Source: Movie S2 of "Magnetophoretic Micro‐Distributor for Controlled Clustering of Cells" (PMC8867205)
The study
The authors build chips of thin-film nickel-iron micromagnets on silicon. A rotating in-plane magnetic field moves bead-labelled objects along the magnets. They test whether elliptical "trampoline" micromagnets, facing "landing" micromagnets across a gap, can handle objects according to size.

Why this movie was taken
It tests the chip with cells rather than plastic beads. Human THP-1 cells, live or killed with camptothecin (which induces apoptosis and cell shrinkage), carry 2.8 µm antibody-coated magnetic beads and are in culture medium with 10% serum. The supplement lists two parts: live and dead cells, then live cells of two sizes. Title cards and labels give the cell type and diameter. The micromagnets appear yellow on orange; the ellipses are the trampolines. Cells were stained with calcein-AM (green, live) and EthD-1 (red, dead), but the frames seen look bright-field. Printed: field 130 Oe, 0.18 Hz, an arrow for rotation direction, "4x" (probably playback speed), scale bar 50 µm. No clock is visible.

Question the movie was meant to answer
What path does each labelled cell take along the micromagnets, and does it depend on cell size or state?

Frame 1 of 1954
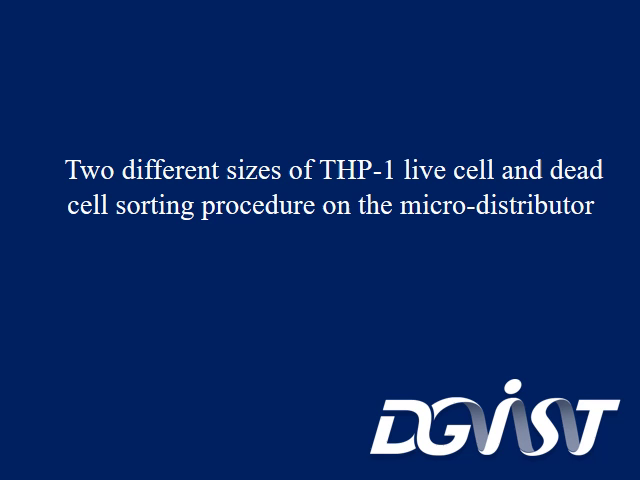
The system is a suspension of THP-1 cells, a human monocytic leukaemia line that normally grows as round, non-adherent cells, carried passively across a patterned magnetic chip. Antibodies on 2.8 µm beads hold onto surface antigens, so each cell's membrane becomes the handle by which it is towed. As the in-plane field rotates, the magnetic poles shift around the edges of the nickel-iron micromagnets, and the bead should follow them, pulling the cell against viscous drag from the medium.

Drag grows with cell radius, and a larger body may also sit differently relative to the magnet edge, so size could decide whether a cell crosses the gap from trampoline to landing magnet. Bead number and position could matter too. Camptothecin links cell state to size: it traps topoisomerase I on DNA, replication turns those lesions into breaks, and the resulting apoptosis shrinks the cell as it loses ions and water. A dead cell may therefore take a different path because it is smaller, rather than because the magnet senses death; comparing live cells of two sizes helps separate these.

No cell is in view yet: the title card only announces sorting of live cells of two sizes and dead cells, so their starting state and paths remain unknown.

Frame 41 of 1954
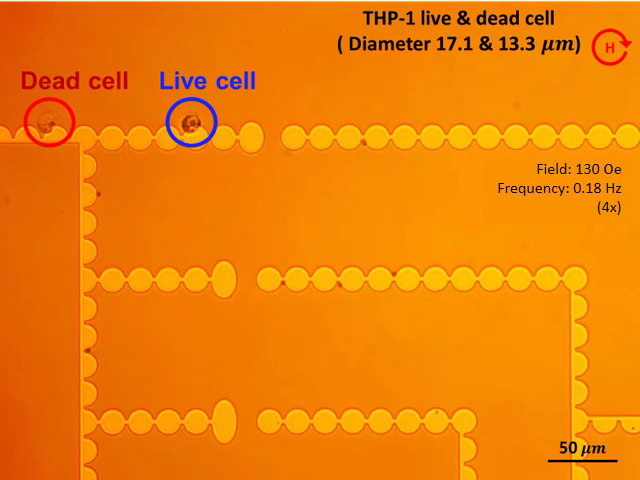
Two THP-1 cells now sit on the upper edge of the same magnet track, the live cell about five discs ahead of the dead one and closer to the first trampoline. The live cell is compact, round and dark. The dead cell is paler with a ragged outline, which fits a failing membrane and cytoskeleton after camptothecin, though focus could contribute. Read in order, the label gives 17.1 µm live and 13.3 µm dead, as apoptotic shrinkage predicts, but the size difference is not obvious by eye.

Their perch at the magnet edge suggests that bound beads hold them there. Small dark specks along other tracks are about bead-sized and are probably free beads. With clockwise rotation, cells on this edge should advance toward the trampoline, roughly one disc per 5.6 s turn. The gap beyond it is about 12 µm, close to a cell diameter, so body size could plausibly matter there. This first view shows no movement yet.

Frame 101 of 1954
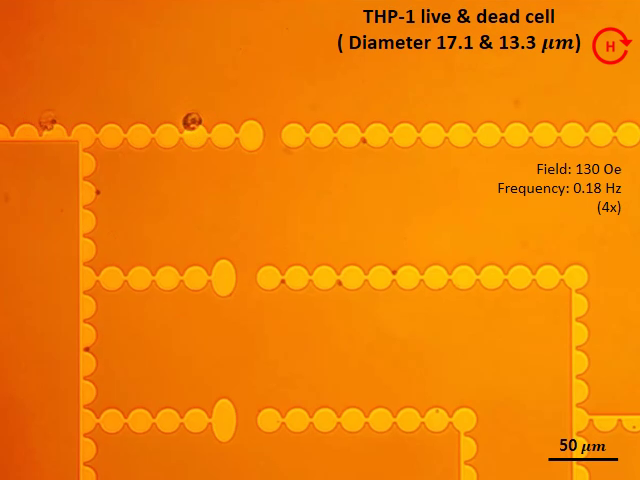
The two THP-1 cells have only just been released to the field, and nothing can yet be said about drag or cell state. The labelled opening view is a held still, so the cells' immobility during it is not a biological pause or a test of the field. When the view is replaced by the running record, both cells are still at their starting magnets, the live one about five discs ahead.

Both look slightly reoriented compared with the still. The dead cell's tapered lower end has drawn in and a dark spot, probably a bound bead, now sits on its forward side, while the dark patches in the live cell are rearranged. A bead fixed to one part of the membrane would probably swing first as the pole moves around the disc, rolling the cell before carrying it forward. How long passed between the still and this view is unknown, so the speed of that turn cannot be read.

The specks on other tracks are in the same places, which could mean stuck beads or debris; an interval without continuous recording cannot tell these from free beads that have not yet been moved.

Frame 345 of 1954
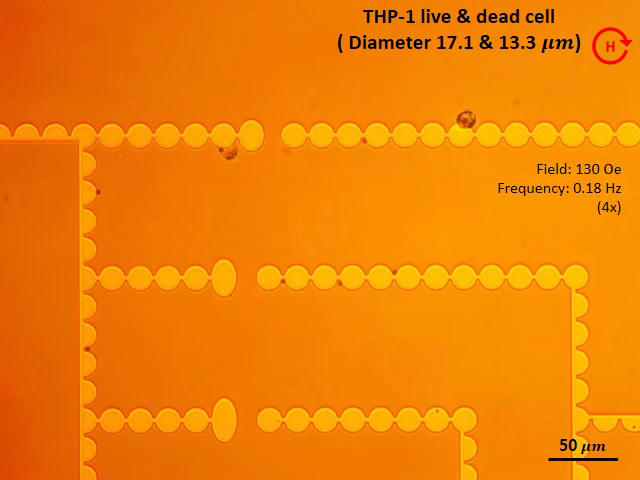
The two THP-1 cells have parted at the gap. The live cell rounds the trampoline, slips down its far flank and, a few microns below the midline, touches the lower flank of the first landing disc; that magnet captures it and carries it up and on to about the seventh disc. The dead cell follows around the same flank, but its bead stays against the trampoline and its body stops about 3 µm short of the landing disc. It is then drawn underneath and heads back along the lower edge, as clockwise rotation predicts.

Before the turn both cells covered nearly equal distances, about eight magnets, so drag on the larger cell did not slow it noticeably. Each also holds or slips back for about one field turn while the other keeps moving: the live cell just before the trampoline, the dead cell one disc earlier. Both are therefore mostly stepped by the field, with occasional missed turns.

Reach fits the parting best: a body wide enough to touch the landing magnet before its bead is pulled under the trampoline is handed over. In another chip of magnetic films, particles small relative to a gap likewise met a barrier and turned back (PMC9783610). With one cell of each kind, bead number and position, or membrane softening in the dead cell, remain alternatives.

The specks elsewhere never moved while the cells were towed, so they are stuck beads or debris.

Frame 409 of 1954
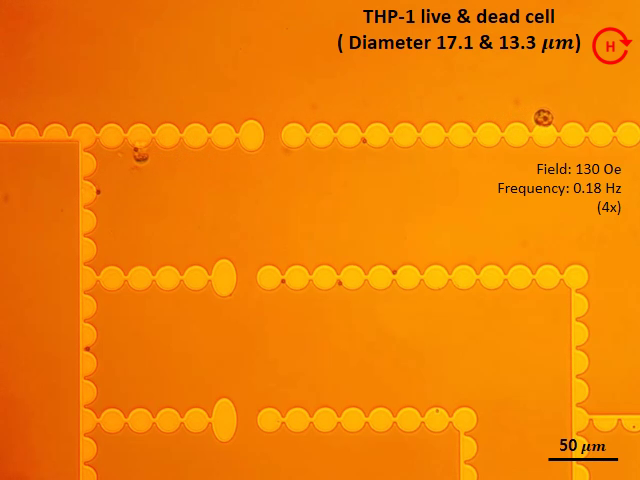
Both THP-1 cells are now towed in step, each gaining about three discs while heading in opposite directions: the live cell goes outward along the landing magnets to about the tenth disc, and the dead cell returns along the lower edge of the trampoline track. Each repeatedly drops toward a notch between discs and rides out over the next curve, at nearly the same moments. Magnetic beads are typically drawn to either pole, so one rotating field can carry traps along both edges at once, and the opposite directions need no difference in cell response.

The matched pace strengthens the view that both are locked to the field and that drag is not limiting here; size or state mattered at the gap. A dark spot, probably a bead, stays against the magnet edge while the dead cell's paler body hangs outward. The live cell's dark pattern keeps changing, consistent with rolling as its beads swing round. Neither cell visibly breaks up or loses its hold.

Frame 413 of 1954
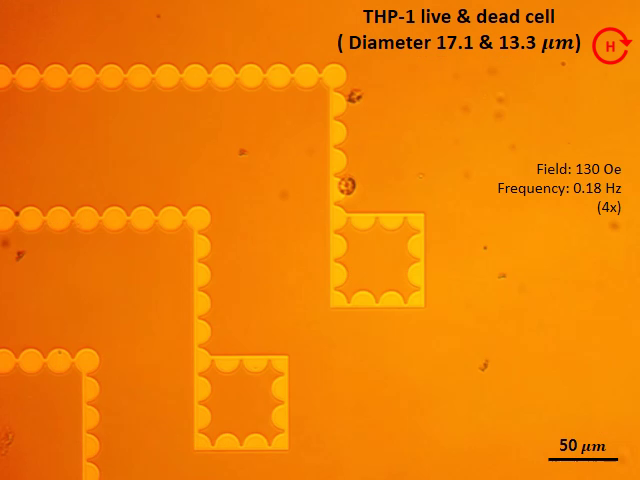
The larger live THP-1 cell has probably completed its sorted route and is now being towed toward the storage chamber. Over these four frames the movie cuts to a neighbouring region: the stuck beads on the second and third landing tracks line up with their earlier positions, so the upper track continues the one the live cell boarded. The round, patterned cell sits on that track's outer edge, past the corner and just above the square enclosure. That is about ten magnets farther on, or roughly ten field turns (near one minute) if the stepping stayed locked. A turn this sharp would need the pole to hand the beads on smoothly, but the movie skips it.

A ragged body lies about three magnets behind. It is unlikely to be the dead cell, which was heading away on the other side of the gap; it may be another damaged cell, or debris with beads. Similar fragments elsewhere are new, so a separate take is possible and the live cell's identity stays provisional.

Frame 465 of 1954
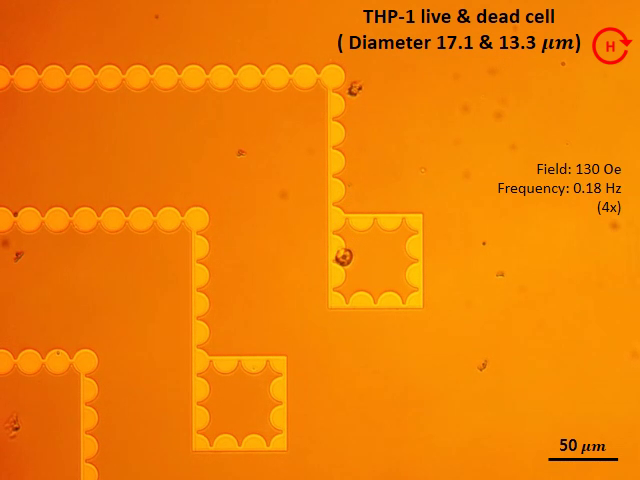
The THP-1 cell is delivered into the storage chamber, still carried passively by its beads. It goes over the corner where the column meets the enclosure, swings back across the magnet wall, then comes out on the scalloped inner face near the second inner half-disc. It advances about 50 µm, or roughly two and a half magnets in about two and a half field turns, the same pace as on the open track, so it probably remains locked to the field. The dark spots inside its outline keep rearranging, consistent with rolling as the beads swing around each curve. The cell stays round and whole, with no sign of its membrane tearing from the pull.

The ragged body near the corner does not follow and even shifts slightly backward, so it is probably debris or a poorly labelled fragment rather than a second towed cell.

The stored cell's dark outline is about 13 µm across, close to the 13.6 µm of the live cell's outline at the gap. Its size therefore does not argue against its being that cell, although the outline lies below the printed 17.1 µm, which may include a fainter rim.

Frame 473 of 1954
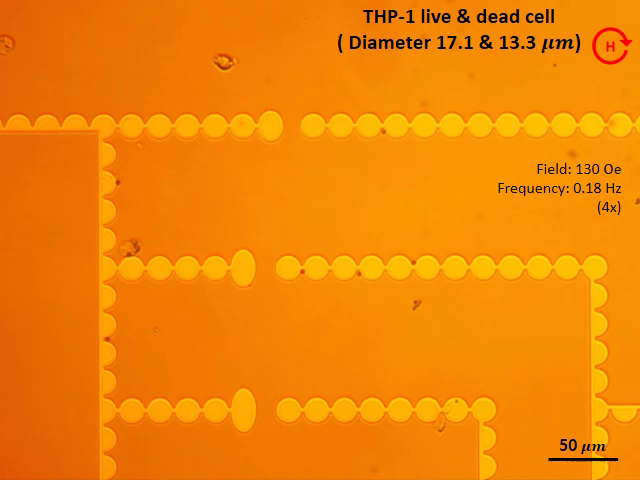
The smaller, dead THP-1 cell is probably being brought to its second sorting test. The movie cuts back to the trampoline side, where a pale, ragged body about 14 µm across sits on the upper edge of the second track, at the first disc past its junction with the vertical column. Clockwise towing from the first track's lower edge would lead down the column's scalloped side and onto this edge, though that passage is not shown. Dark, bead-like spots lie against the magnet and on the body's forward side, so it appears to remain tethered by its membrane despite its damaged look. Finding it here makes it more likely that the stored cell is the live one.

Ahead lies a taller trampoline, with a gap of about 15 µm, slightly wider than the first. If this smaller cell crosses, my body-bridging explanation would be weakened, and trampoline shape, through its effect on the magnetic trap, would matter more.

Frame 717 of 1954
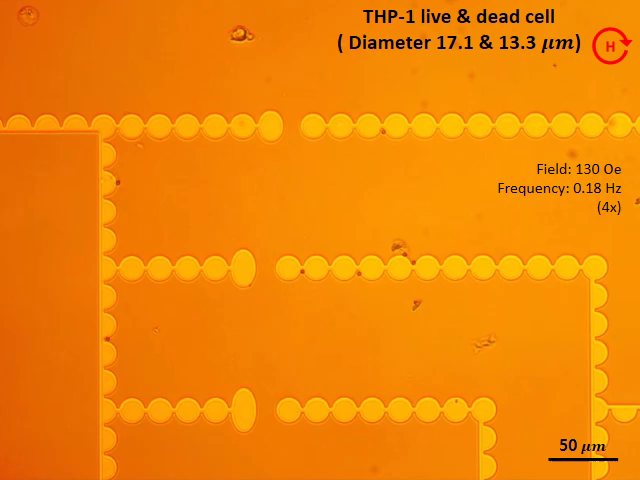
The dead THP-1 cell now passes the test it failed before. Its bead carries it along the upper edge to the second trampoline's far shoulder, then swings to the body's leading side in the roughly 15 µm gap, meets the near flank of the first landing disc and tows the cell on to about the fifth. It covers some nine magnet steps in about twelve field turns, so towing is not strictly one step per turn: it holds for about one turn on the disc before the trampoline and uses about two turns at the gap. The pale body pivots outward from the bead, and the membrane still holds it.

Crossing a wider gap with the smaller body weakens my explanation that body length against gap width decides transfer. The taller trampoline probably has a weaker pole along its flatter side, letting the landing magnet win the bead of a smaller cell; a larger cell may hold its beads farther from the magnet and so escape the first trampoline.

Untethered bodies elsewhere drift at about a third of this cell's pace or less and mostly across the rows rather than along them, so flow cannot account for the transport.

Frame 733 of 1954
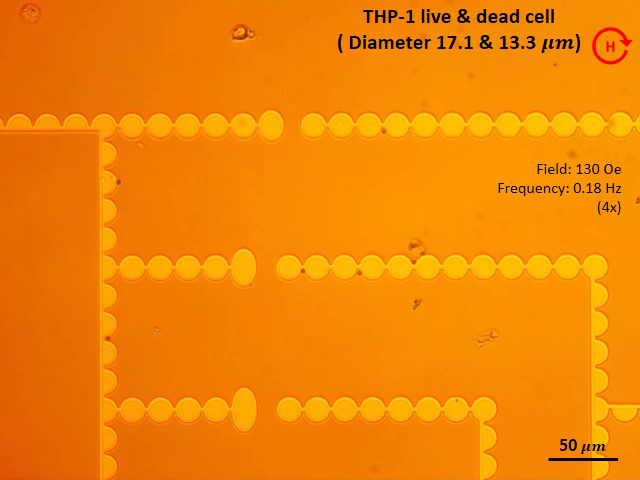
The dead THP-1 cell is being handed from the fifth landing disc to the sixth, carried by a dark spot on its forward, magnet-facing side that is probably its bound bead. This bead slides off the fifth disc's forward shoulder, drops into the notch and climbs onto the rear shoulder of the sixth, as expected if the magnetic trap moves from one disc to the next as the field turns. The pale body travels above it and dips less. It advances about 12 µm, roughly 0.6 of a magnet step in about three-quarters of a field turn, so this handover keeps close to the field's pace.

A second dark spot nearby is not cargo; it stays in the notch and is probably a stuck bead. The cell's bead briefly touches or overlaps it, then leaves it behind. Any attraction between them was too weak to hold the cell, and the damaged membrane still keeps its bead.

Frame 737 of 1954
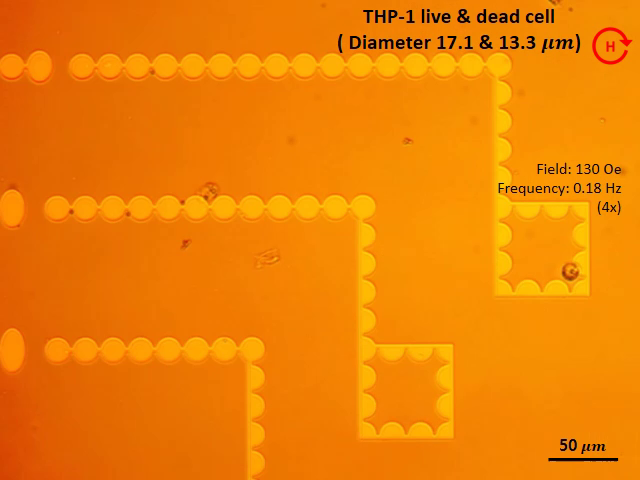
The two THP-1 cells are now held on separate routes: the live cell is confined in the chamber at the end of the first landing track, while the dead cell is still being towed along the second, toward an empty chamber. Both appear in one view of connected tracks, so the stored cell is much more securely the live one than I allowed.

The live cell has moved from near the chamber's second inner half-disc to the lower far corner. It was probably walked down the entry wall and along the floor, as clockwise poles would carry it on inward-facing curves. That path was off camera, so extra circuits or a stall are possible. It remains compact and whole.

The dead cell's bead now rides past the crest of the sixth disc. The cell has gained nearly one magnet step, too much for four frames at its earlier pace, so the cut probably skips most of a field turn. The stuck bead stayed in its notch, confirming it was not cargo.

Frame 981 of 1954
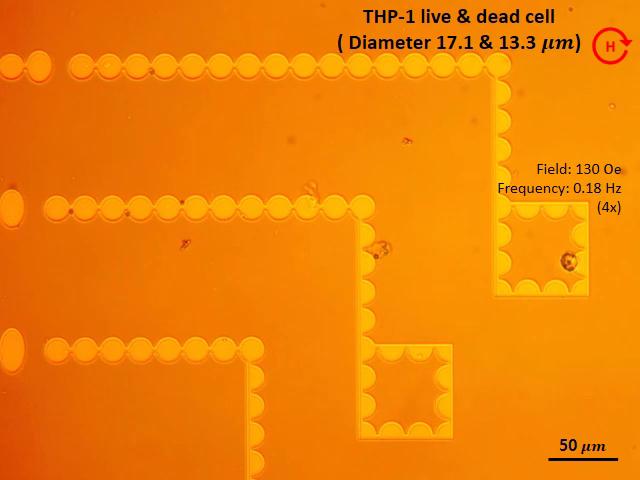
The chamber confines the live THP-1 cell as a circulating cell, not a parked one. It climbs the far wall, crosses the ceiling, descends the entry wall and returns along the floor to just beyond its starting point, slightly more than one lap. Its counterclockwise path under a clockwise field supports the inward-curve explanation. Extra circuits before the last cut are now more plausible than a stall.

Meanwhile the dead cell finishes its row, rounds the corner disc and descends the column toward its own chamber. Its bead stays against the magnets while the pale body swings from above to outward, so the membrane attachment survives a sharp turn.

The dead cell does not step on every field turn. It holds for about one turn in a notch midway along the row, again on a disc crest, and again on the corner disc, while the live cell moves on around its chamber; it gains only about seven or eight magnets in roughly twelve turns. The field was therefore turning, and the delay is local to this cell, perhaps because its bead fails to change magnets on some turns. The live cell, which covers about eight half-discs and four corners, also lingers once on the floor.

A pale, ragged body drifts steadily up across the track without being captured, so it probably lacks effective beads. Its drift opposes the dead cell's descent, making flow an unlikely driver.

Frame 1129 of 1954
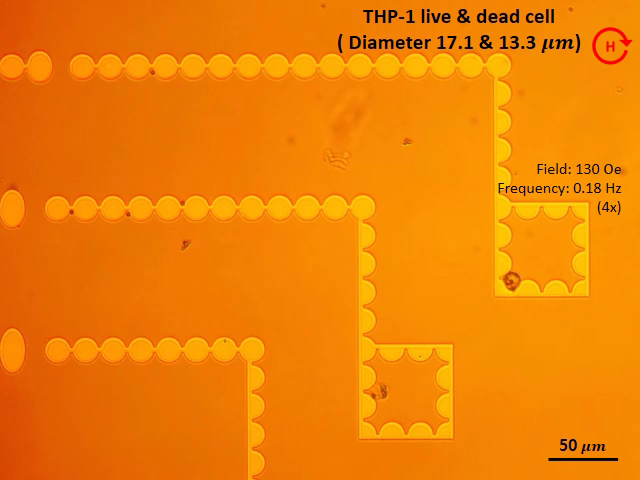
The sort is complete: the dead THP-1 cell enters its own chamber while the live cell keeps circling in the other, so the two are held apart. The dead cell comes down the column, moves onto the chamber's upper outer edge, holds there for about one field turn, then swings back across the magnet wall and starts down the inner entry wall. The live cell entered by the same detour, so this gate probably works by handing beads from the outer to the inner edge, regardless of cell size or state.

The live cell climbs the far wall, crosses the ceiling and descends to the lower entry corner. It overlaps the entry wall without leaving, which suggests that the gate favours entry over exit.

Both cells make about 100 µm of net progress in about seven turns, so the same field tows both at similar average pace, although the dead cell's wait at the gate shows that it can miss a turn. Its dark patches shift as its body pivots, probably from rolling or focus; it stays ragged, but its membrane still holds the bead. The loose pale body keeps drifting away untrapped.

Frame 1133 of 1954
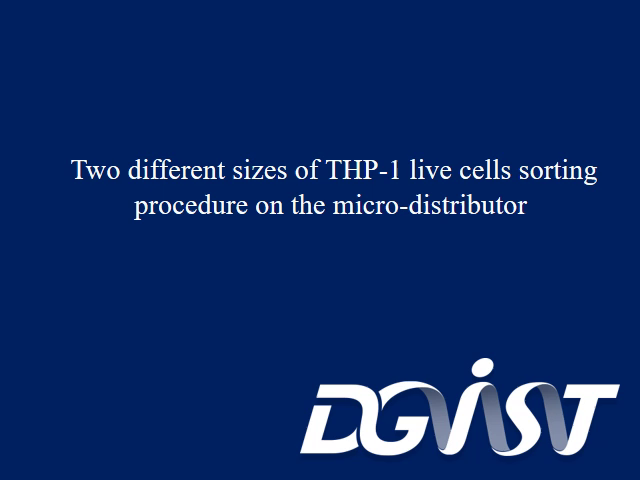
The movie now turns to a comparison that separates cell size from cell death: two live THP-1 cells of different diameters. Only the title card is visible, so the first pair's fates stay as last seen, with the live cell circling in its chamber and the dead cell just inside its own.

In the first pair, 17.1 against 13.3 µm means about a twofold difference in volume, so state and size changed together. Healthy cells can differ this much too: dividing cells roughly double their volume between divisions, so an unsynchronised THP-1 culture should contain small and large live cells, probably at different cell-cycle stages.

If the smaller live cell also turns back at the first trampoline and crosses at the second, size would be enough to explain the dead cell's route. If it crosses at the first, membrane softening, bead number or bead position would become more likely causes, although one pair cannot settle this.

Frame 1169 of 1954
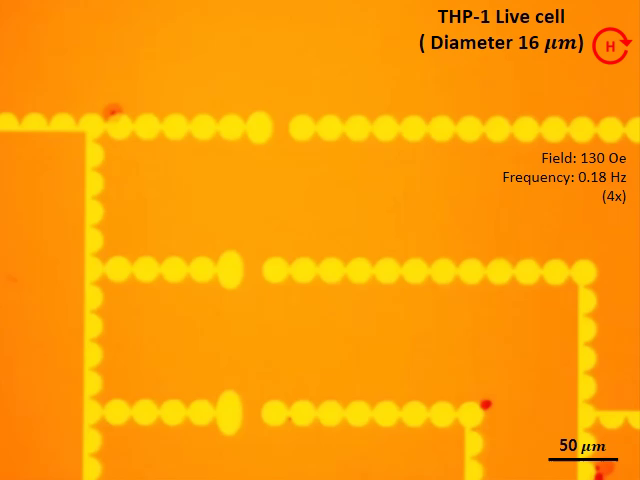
The live-cell comparison begins with a THP-1 cell printed as 16 µm, held on the upper edge of the first track in the notch just past the column junction. A dark spot lies inside its pale, rounded outline toward the magnet; this is probably a bound bead acting as the handle. Under the clockwise field, the cell should pass five discs and then meet the first trampoline and its roughly 12 µm gap. Only one diameter is shown, so it is not yet clear whether this is the larger or smaller live cell. At 16 µm it has about 80% of the volume of the 17.1 µm cell that crossed here and about 1.7 times that of the dead cell that turned back.

A compact dark body about 8 µm across, at the corner of the third landing track, is too large for one bead; it may be a bead cluster or shrunken cell. A pale body with dark spots beside the second column could be another labelled cell. This first view cannot show whether either is moving.

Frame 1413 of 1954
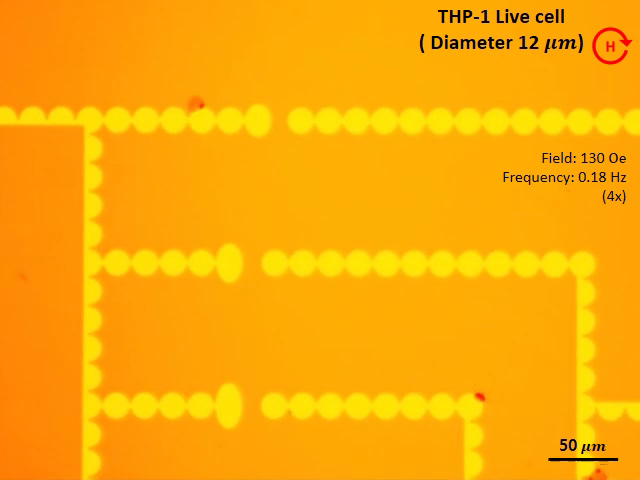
The 16 µm live THP-1 cell crosses the first gap, giving a second example of a large live cell taking this route. Its bead tows it over the discs and down the trampoline's far flank, where the cell hangs in the gap about 10 µm below the midline; the landing row then captures it from the lower side and carries it up and over to the fourth disc. It covers about ten magnets in about ten field turns, so it stays locked to the field and capture costs it little time. The release size at this trampoline probably lies below 16 µm, though both crossers are live and state is not yet excluded.

The movie then cuts to a 12 µm live cell on the same edge, first seen at the second disc and now with its dark bead at the fourth disc's crest and its paler body trailing. It has about 40% of the larger cell's volume, so turning back would favour size over death.

The dark corner body rocks in place about once per turn without advancing, probably a pinned bead cluster. The pale body by the second column is not towed either.

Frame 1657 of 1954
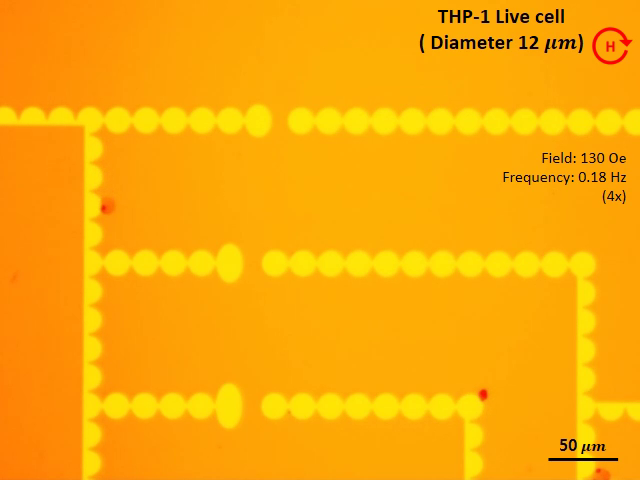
The small live THP-1 cell turns back at the first trampoline, so death is not needed for this route and small size is enough to explain it. Its bead climbs to the trampoline's top and waits there for about two field turns, while the pinned corner body keeps rocking, so the field has not stopped. It then rounds the flank facing the gap, where the body falls about 5 µm short of the landing disc, and is carried underneath and back along the track's lower edge.

Among these live cells, the release size lies between 12 and 16 µm; if state has no effect, the dead cell's return narrows this to 13.3–16 µm. A smaller body probably keeps its bead deeper in the trampoline's magnetic trap, although bead number and position remain alternatives with so few cells.

The cell then passes the junction and descends to about the column's third half-disc, directly showing the passage I inferred for the dead cell. On the return it moves about one magnet per 18 frames, close to once per turn, so away from the trampoline it is nearly locked to the field. Its pale body pivots around the bead without losing it. The second trampoline comes next.

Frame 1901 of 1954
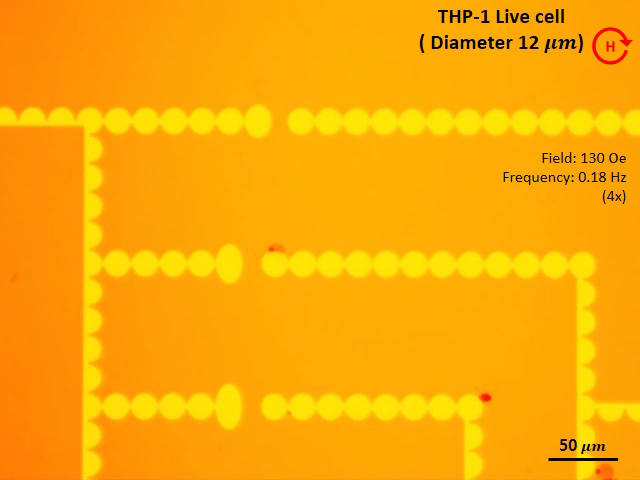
The small live THP-1 cell crosses at the second trampoline after turning back at the first, so it repeats the dead cell's route at both gaps. Size is therefore enough to explain the dead cell's sorting, although bead number and position remain uncontrolled. The bead tows the body down the column, with a hold of about one turn on the way, and along the second track's upper edge to the trampoline.

Transfer then takes several attempts. The bead reaches the crest, slips back, swings once toward the gap and returns to the trampoline's shoulder. On the next pass it slides down the far flank and is released a little below the midline, where it meets the near flank of the first landing disc. It stays there for more than two further turns, once swinging back into the gap, before climbing to that disc's crest with the pale body leaning forward. About 32 µm from crest to crest takes some 80 frames, or about five turns. The pinned corner body rocks throughout, so the field keeps turning and the delay belongs to this bead, probably shuttling between competing poles.

A 12 µm body crossing a roughly 15 µm gap further weakens body-bridging. The taller trampoline probably holds the bead less tightly, so even a small cell is released; its release size probably lies at or below 12 µm.

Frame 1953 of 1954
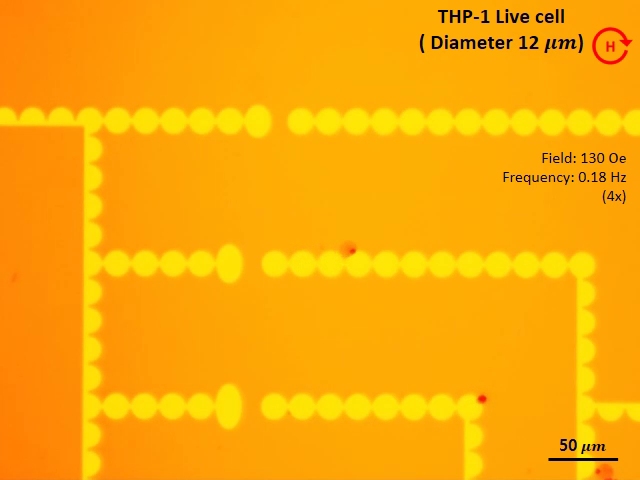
The small live THP-1 cell is now captured by the second landing row and towed normally again. Its bead reaches three successive notches at even intervals, about 17 frames apart, and ends near the fourth disc's crest. This regular stepping fits renewed locking to the field and ties the earlier slow transfer to the gap itself rather than to high drag or weak bead binding. The pale body leads the bead at the first disc, swings across the magnet edge near the second and then trails, so the membrane attachment probably acts as a pivot. The pinned corner body only reorients, consistent with continued field rotation.

The movie ends before this cell reaches a chamber. Across four cells, the 16 and 17.1 µm cells cross the first gap; the 12 and 13.3 µm cells turn back and cross the second. Path follows size, and death probably acts through shrinkage. Bead number and position remain uncontrolled, and no large dead cell was tested.

